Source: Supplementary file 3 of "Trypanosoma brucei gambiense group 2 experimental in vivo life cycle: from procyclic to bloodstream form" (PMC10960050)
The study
The authors feed male Glossina palpalis gambiensis tsetse flies sheep blood mixed with cultured procyclic (insect midgut stage) Tbg2 parasites, strain HTAG107-1, isolated from humans in Côte d'Ivoire. They test fly saliva by PCR about 35 days later, let PCR-positive flies bite immunosuppressed BALB/c mice, and check fly organs and mouse blood by microscopy.

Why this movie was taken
To show living material from three sites in the cycle. Three panels play side by side, labelled 1. Procyclic Tbg2 (tsetse midgut), 2. Metacyclic Tbg2 (tsetse salivary glands; metacyclic is the mammal-infective stage) and 3. Bloodstream Tbg2 (mouse blood). There is no fluorescent marker; dissected fly organs were viewed by phase contrast at 400×. Magnification for the blood panel is not stated. Drawings below show fly or mouse; red probably marks the parasites' location in the fly, as in the paper's life-cycle scheme. What the two black arrows in panel 2 mark is not stated. No clock, frame interval or scale bar is given.

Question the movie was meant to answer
Are trypanosomes visible in each of the three samples, and if so, how do they look and move there?

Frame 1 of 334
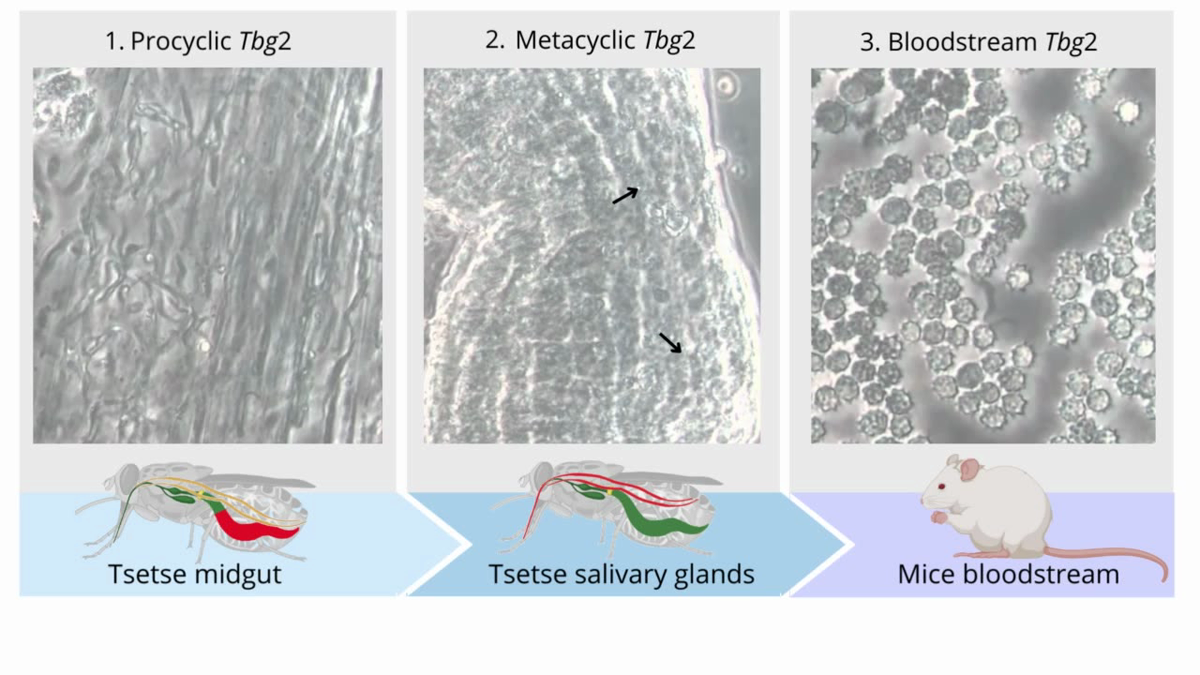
The system is one parasite, *Trypanosoma brucei gambiense* group 2, in three successive habitats. From other work, procyclic cells multiply in the tsetse midgut wearing a procyclin coat. Their descendants travel through the proventriculus to the salivary glands, attach there as epimastigotes, and give rise to infectious metacyclics (PMC4214818). These already carry the variant surface glycoprotein coat needed in mammalian blood, where bloodstream forms divide. At every stage a flagellum drives swimming, its beat normally running from tip to base (PMC9536576).

In the midgut, many slender, wavy, tapering bodies lie among the tissue, consistent with a heavy procyclic infection. The long parallel strands beside them could be aligned parasites, but may be gut muscle or stretched wall. The salivary gland is a thick, granular tissue with a bright edge, and no single metacyclic stands out, even near the arrows, though a knot of curled bright detail lies beside the upper one. In the mouse blood, red cells are crenated, probably from osmotic or drying stress on the slide, and crowd around cell-free plasma. A long, thin, S-curved body lies at the edge of the central plasma gap, one end against the red cells and the other thinning into the plasma. Its shape and length, three to four red-cell widths, fit a bloodstream trypanosome. A still frame cannot show beating, so motion must separate parasites from host fibres and folds.

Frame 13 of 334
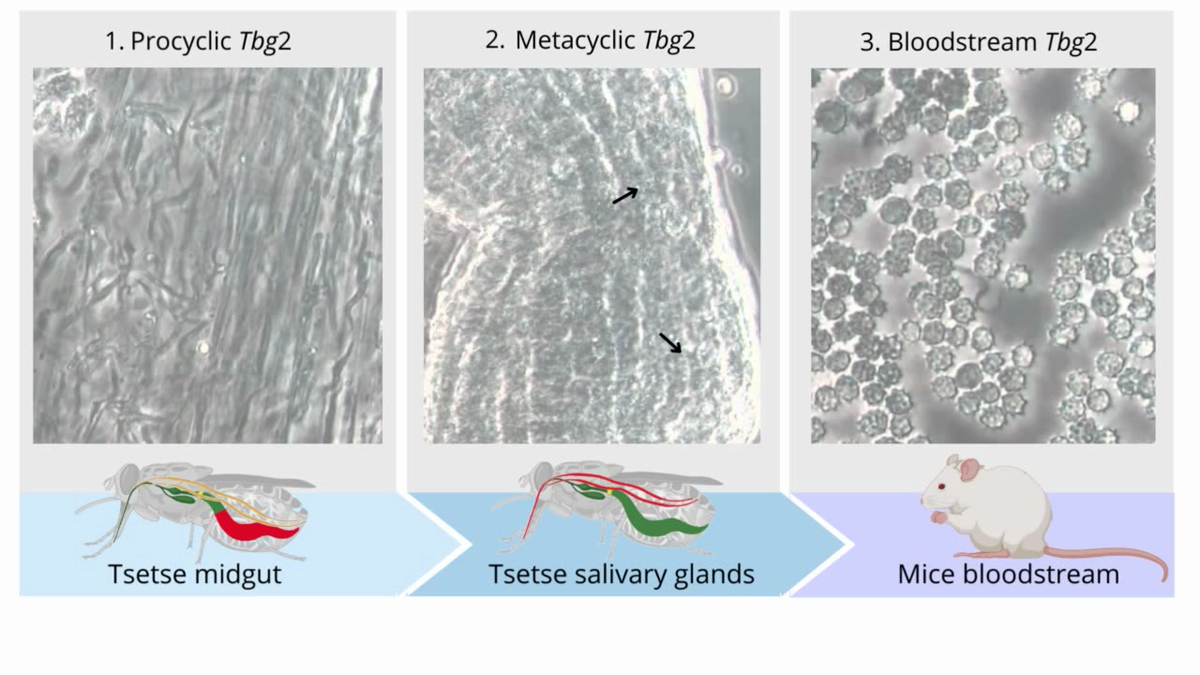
The midgut procyclics are alive and beating. In the loose material beside the strands, slender bodies bend, cross and re-form their tangles from moment to moment, while the bright granule near them and the inner band of parallel strands stay almost in place. Drift would carry everything together, so the bodies are probably bending themselves, driven by dynein sliding the microtubules of the attached flagellum. They writhe with little net travel, probably because crowding and tissue hem them in. The inner strands' stillness favours gut muscle or wall over packed parasites there. The outer strands differ: their outlines shift continually, about three times as much as the inner ones, so moving parasites are probably packed among them too.

In the blood, the S-shaped trypanosome beats vigorously. It straightens into the plasma, then curls into a hook, with its other end staying near the red-cell cluster. The red cell beside it is pushed sideways by about a third of its width, while cells away from the gap do not move. Local pushing rules out flow or stage drift and shows that the parasite exerts force; in fresh mouse blood, trypanosomes likewise displace red cells without deforming them (PMC3499580).

In the salivary gland, fine bright detail near the upper arrow changes, but the whole tissue also shifts slightly and drifts in focus, so parasite movement cannot yet be separated from that.

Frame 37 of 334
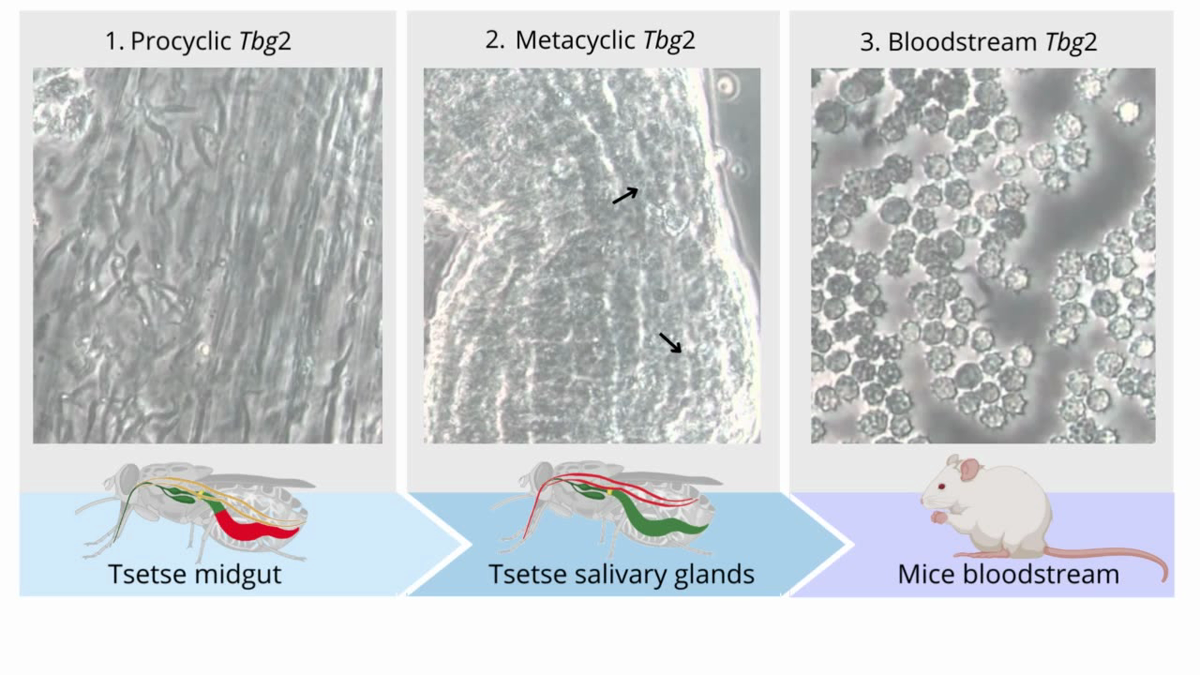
The midgut procyclics keep beating without dispersing. The tangle beside the strands repeatedly opens and closes as its slender arms change angle, yet its centre stays put, and the paired bodies near the top of the tissue swing apart and re-bend around nearly the same spot. Sustained bending without travel suggests that the flagella are working but the cells are caught on one another or on tissue; attachment at one end or late division could look similar. Fine lines among the upper strands also shift, so some parasites may lie over or between these largely fixed host fibres.

In the blood, the slender body at the plasma gap goes from a hooked curve to a straighter, then wavy shape while adjacent red cells hold position. This repeated reshaping strengthens its identification as a live bloodstream trypanosome, probably wedged against the cells.

Salivary gland texture flickers near the upper arrow, but still no individual metacyclic can be traced.

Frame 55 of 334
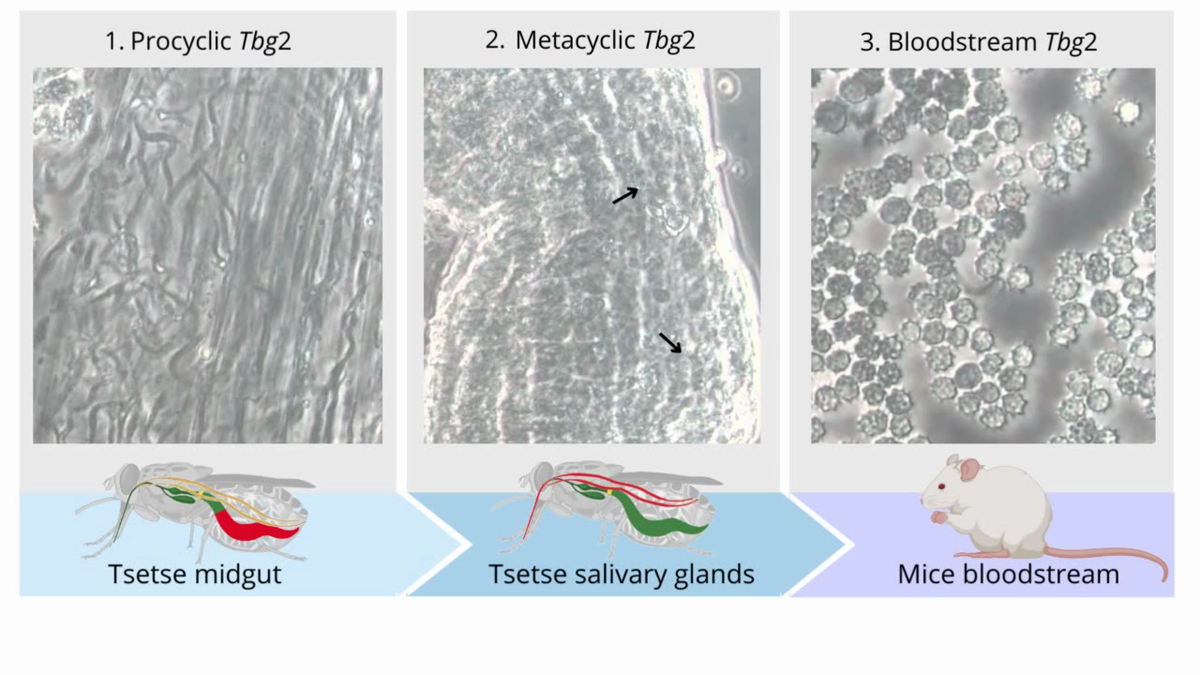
The midgut procyclics keep beating, and some now reach beyond the spots where they had been writhing. Below the upper cluster, a curled body straightens, and slender dark bodies then lie along the margin of the strands, ending as an inverted V where only faint texture was before. One or more parasites probably swam or slid down there, though cells rising into focus or extending from an anchored end could look similar. If they did travel, the earlier picture of beating in place needs softening: confinement is uneven, and some cells may find gaps. The lower tangle stays caught, its arms spreading wide and low about the same centre, while the granule and strands barely move.

In the blood, the probable trypanosome goes from a clear hook to a fainter, shallow curve at the plasma edge. It is still bending among stationary red cells and has probably tilted partly out of focus.

The salivary gland shows only slight texture changes, so metacyclic motility remains undemonstrated here.

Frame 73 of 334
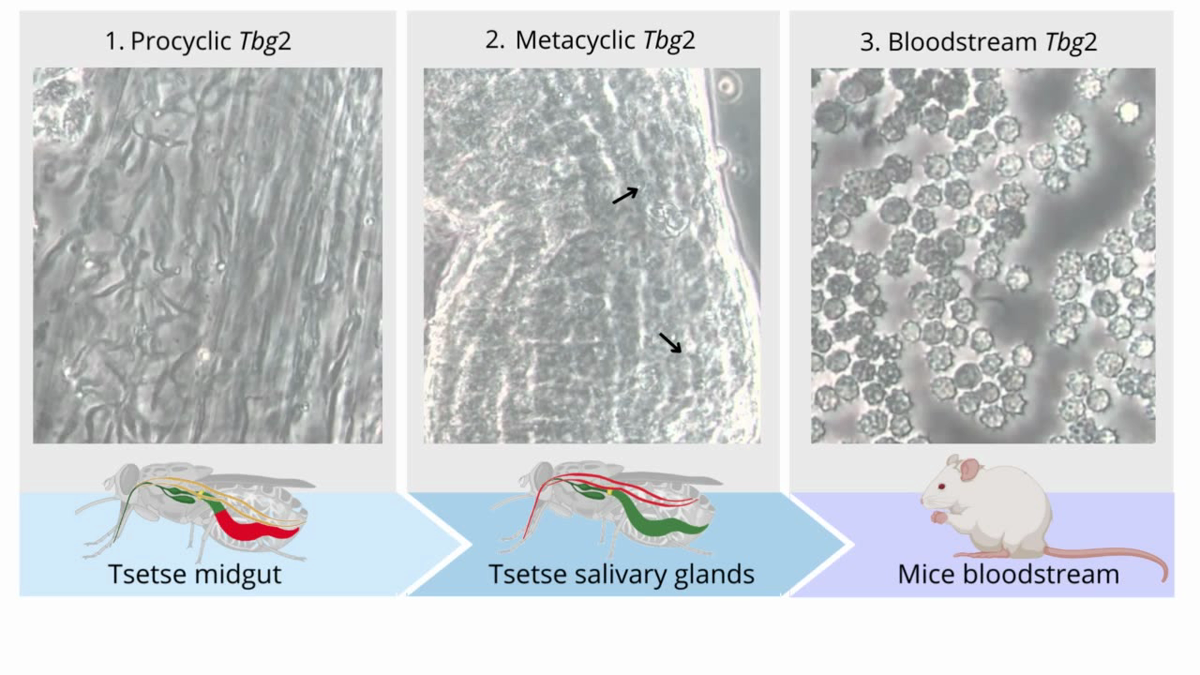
The midgut procyclics go on beating, but the arrangements they make are short-lived. The inverted V beside the strands comes apart: its long arm fades from the top down, leaving a short bent piece near the strand margin, while the other arm stays close by as a dark, steeper body. The V was therefore probably separate cells crossing briefly rather than a fixed fold or one branched structure. The fading arm may have swum off or tilted out of focus, so its earlier appearance is weaker evidence for travel than I suggested. The lower tangle again re-forms, now with arms radiating from a dark centre, as expected if beating cells stay snagged together. The strands hold their position.

In the blood, the probable trypanosome sharpens again into a thin, curved body reaching into the plasma gap. Its return at the same site among still red cells fits a tethered or wedged cell rocking through focus.

Fine detail beside the upper arrow in the salivary gland changes outline, but no metacyclic can be separated from the tissue.

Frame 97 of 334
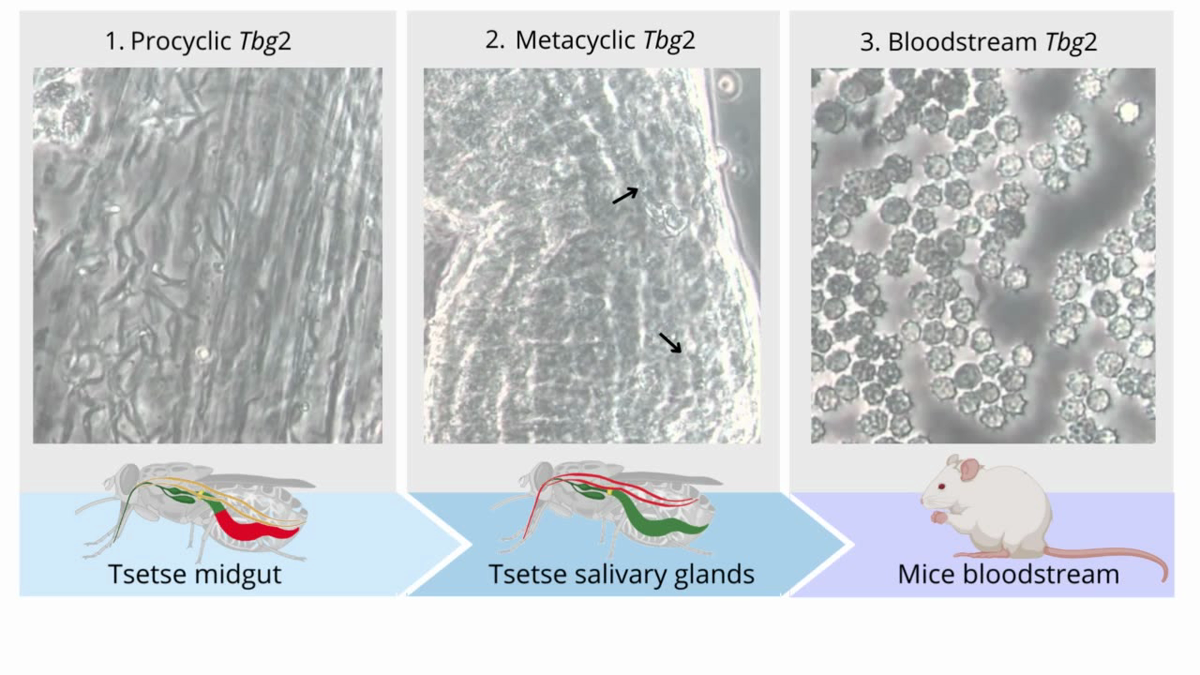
The midgut procyclics keep bending in three dimensions, not just side to side. In the upper cluster, a dark, looped body gives way to an angular, bright-edged tangle at the same place, while the inner strands stay put. Under phase contrast, this switch from dark to bright probably means that beating parasites are tilting through the focal plane, although different cells could be replacing one another. That adds caution to reading any disappearance here as swimming away. The tangle midway down the loose material spreads its arms into a star and then regroups around much the same centre. Near it, a slender body late in the interval carries a bright spot at its upper end, perhaps where it curves out of focus.

In the blood, the trypanosome stays in view at the plasma edge, folding and unfolding until it ends as an S against the red cells. It nudges the two cells bordering the gap by a small fraction of their width while more distant cells stay still.

The salivary gland tissue has settled, which makes real movement easier to see. Small patches beside the tips of both arrows still change four to five times as much as quiet tissue elsewhere. Focus or tissue drift would alter everything together, so this is probably living movement. Parasites are the likeliest source, but no single cell can be outlined.

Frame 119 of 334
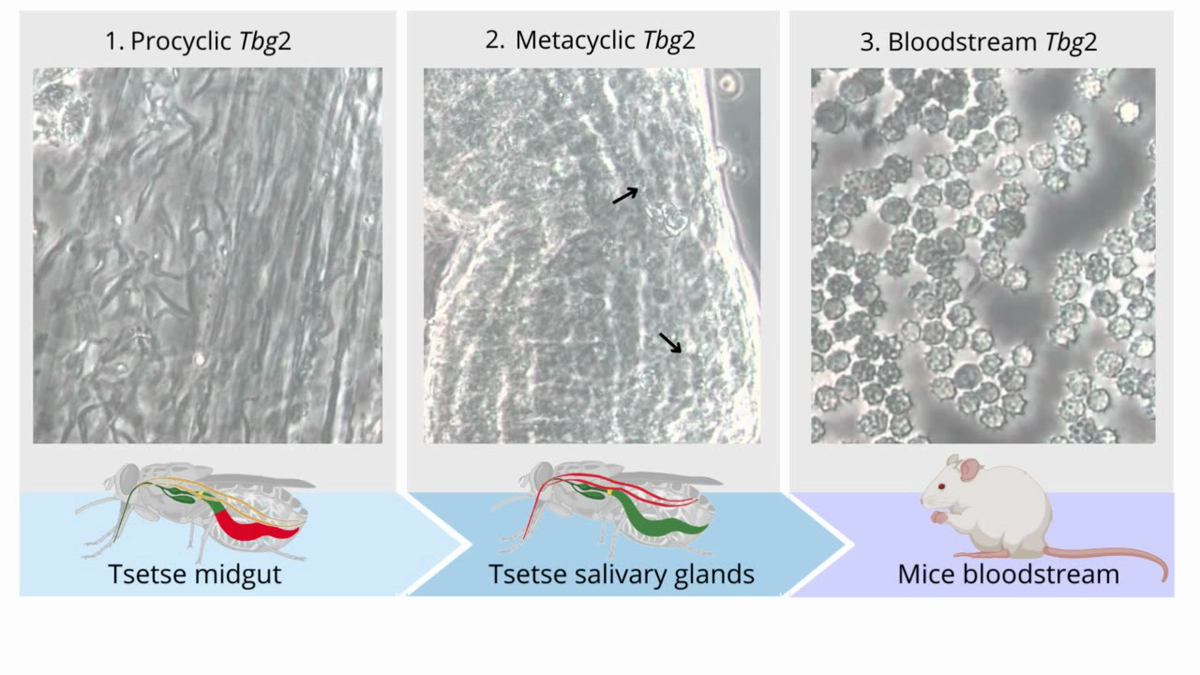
The midgut procyclics keep beating, and the cells at the strand margin change most. A dark, looped body there shortens, briefly forms a small inverted V and then mostly gives way to fainter pieces, while a row of fine granules becomes clear along the same margin. The granules then hold their place, so they are probably host or gut material uncovered as a parasite bent away or left the focal plane. The neighbouring tangle pushes a long, straight arm toward the bright granule, then spreads into a star around nearly the same centre. This again fits cells that beat freely at one end but are snagged at the other, although several crossing cells could produce it.

In the blood, the trypanosome stays at the same plasma edge, bending from an S into a tight fold whose two limbs lie side by side. As it folds, the red cell below it slips away by about a sixth of its width, so the parasite is working against its neighbours rather than drifting with them.

In the salivary gland, the tissue is almost motionless, yet the patches at both arrow tips keep changing, several times more than their surroundings. This strengthens the case for moving parasites there. In other work, freed metacyclics are curly cells with a curly waveform (PMC5570225), but these patches are too dense to show which stage they hold.

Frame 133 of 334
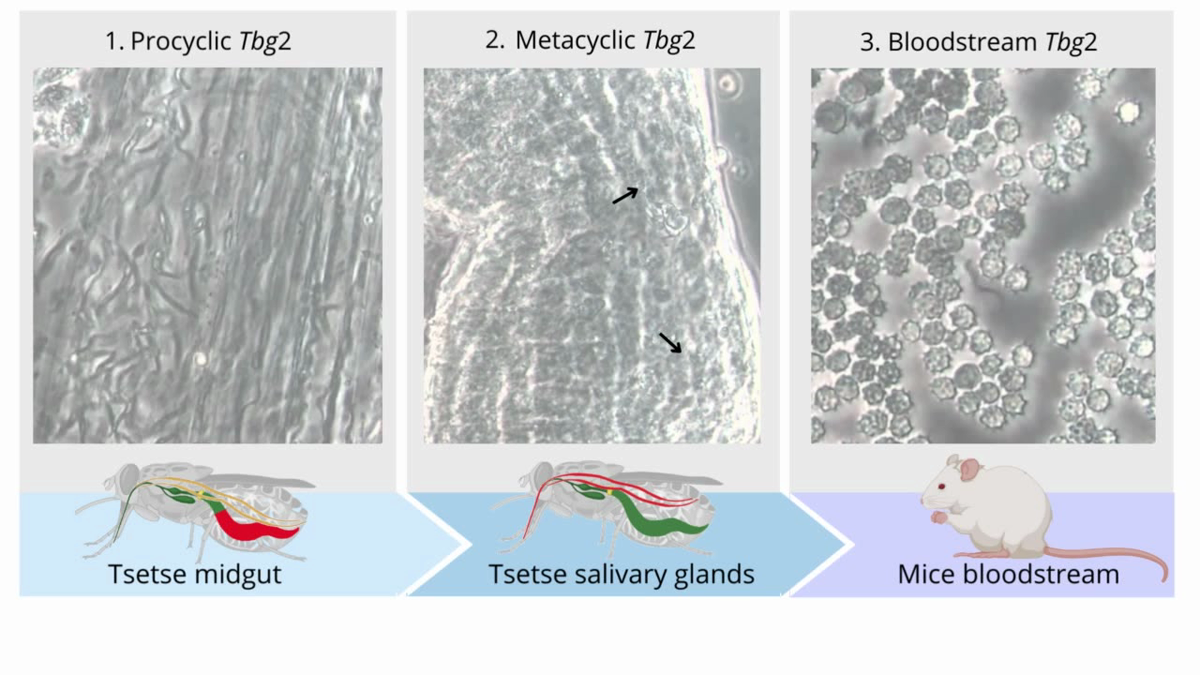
Single procyclics can now be made out among the outer strands, not only in the loose material. Near the lower outer strands, a curved, slender body bows sideways and loops for much of the interval, then gives way to a short, dark, forked shape while the surrounding fibres hold their line. Such local reshaping fits one or two parasites bending over or between host fibres, although a flexing loose fibre pulled by neighbouring cells remains possible. In the tangle, the long arm toward the granule keeps nearly the same direction while others fan out and regroup around it, so cells in one cluster beat independently and to different extents.

In the blood, the trypanosome opens from its tight fold, darkens and extends into the plasma gap as a long, wavy, tapering body, one of its clearest views so far. Its upper end stays among the same red cells, which suggests wedging or loose attachment there.

In the salivary gland, the knot of curled bright detail barely changes, but between it and the upper arrow tip a small dark, rounded patch appears, shifts and vanishes, and fine lines beside the lower arrow flick back and forth. The rest of the gland is still, so these are probably moving parasites, though none can be traced end to end.

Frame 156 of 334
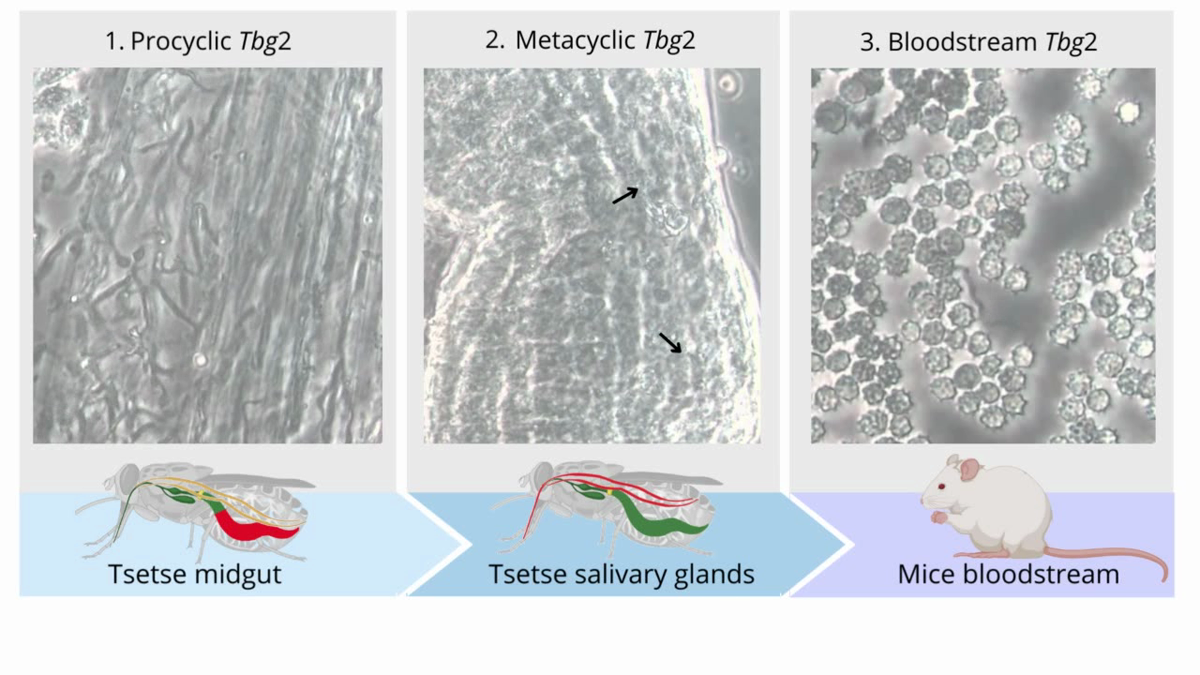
The midgut procyclics keep beating, but cells in the same tangle move by different amounts. The long, straight arm pointing at the bright granule holds its line and ends darker and sharper, and a dark, rounded knob becomes clear at the tangle's upper end and stays there. The knob is probably a cell curled up or seen end-on, though a snag of host debris that pins the cells is possible. Below, a bright loop opens and then breaks into short, crossing pieces, while a slender body under the upper cluster re-bends into an S near the same spot. The forked shape over the outer strands fades while the fibres stay, favouring a parasite over a fixed fibre.

In the blood, the trypanosome repeatedly swings between reaching into the plasma and lying steeply along its edge, where it ends thin and faint. The nearest red cells shift only slightly, which again fits a beating cell held near one end.

The salivary gland is at its stillest, so the contrast there is at its clearest: the patches at both arrow tips change roughly six to ten times as much as quiet tissue. Moving parasites remain the best explanation, but no metacyclic can be traced as a separate cell.

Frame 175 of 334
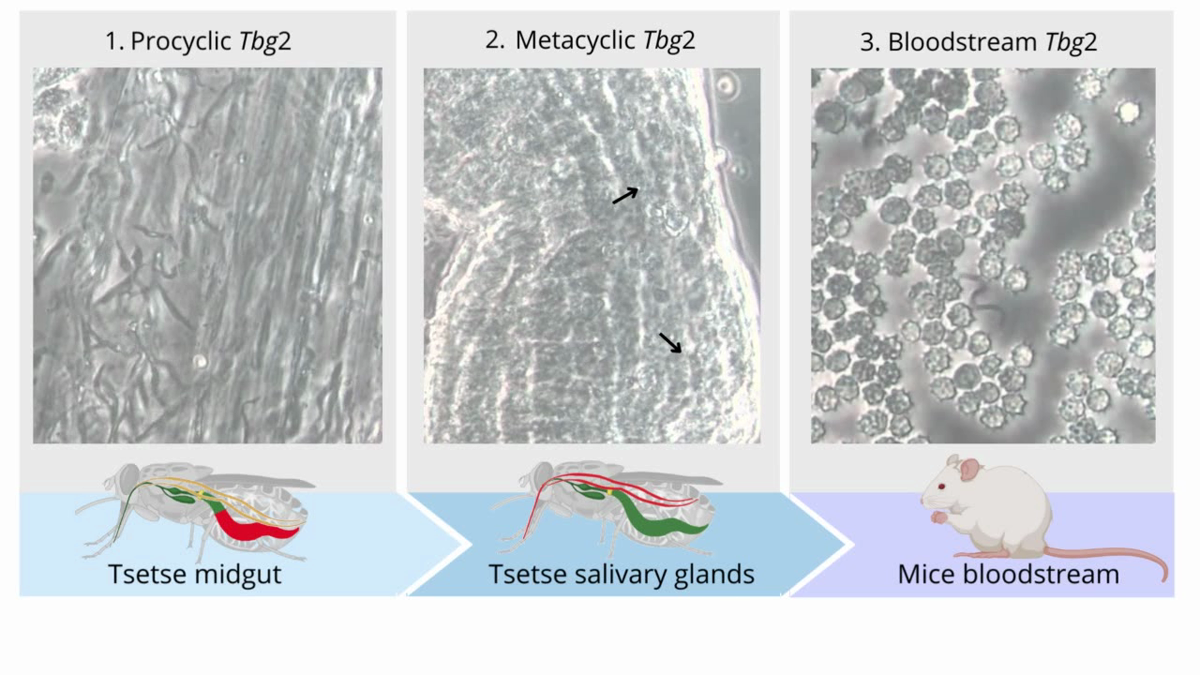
The midgut procyclics keep beating, and the upper cluster changes most. A hooked body there straightens into a long, thin, near-vertical form, then ends as fine arms splaying from a bright-edged knot at its upper end. One cell probably unbent, with others crossing over it by the end. Just above the tangle, a short, tapering body appears early and stays in nearly the same place, tilting only slightly; a cell that swam in or rose into focus would both look like this. The rounded knob and the long arm toward the granule also persist while neighbours re-bend, so some cells are probably pinned or beating weakly.

In the blood, the trypanosome swings from the plasma edge far out into the gap, then draws back into a sharp double bend. The two limbs seen at the end join in one continuous curve through the preceding frames, so this is one bent cell, with no sign of a second or of division.

The salivary gland shifts as a block at frame 163 and settles partly back over the next few frames, probably from a knock to the slide or stage. At frame 175 its clip returns to its opening image. Neither jump is parasite movement, and gland activity from here repeats what was already seen.

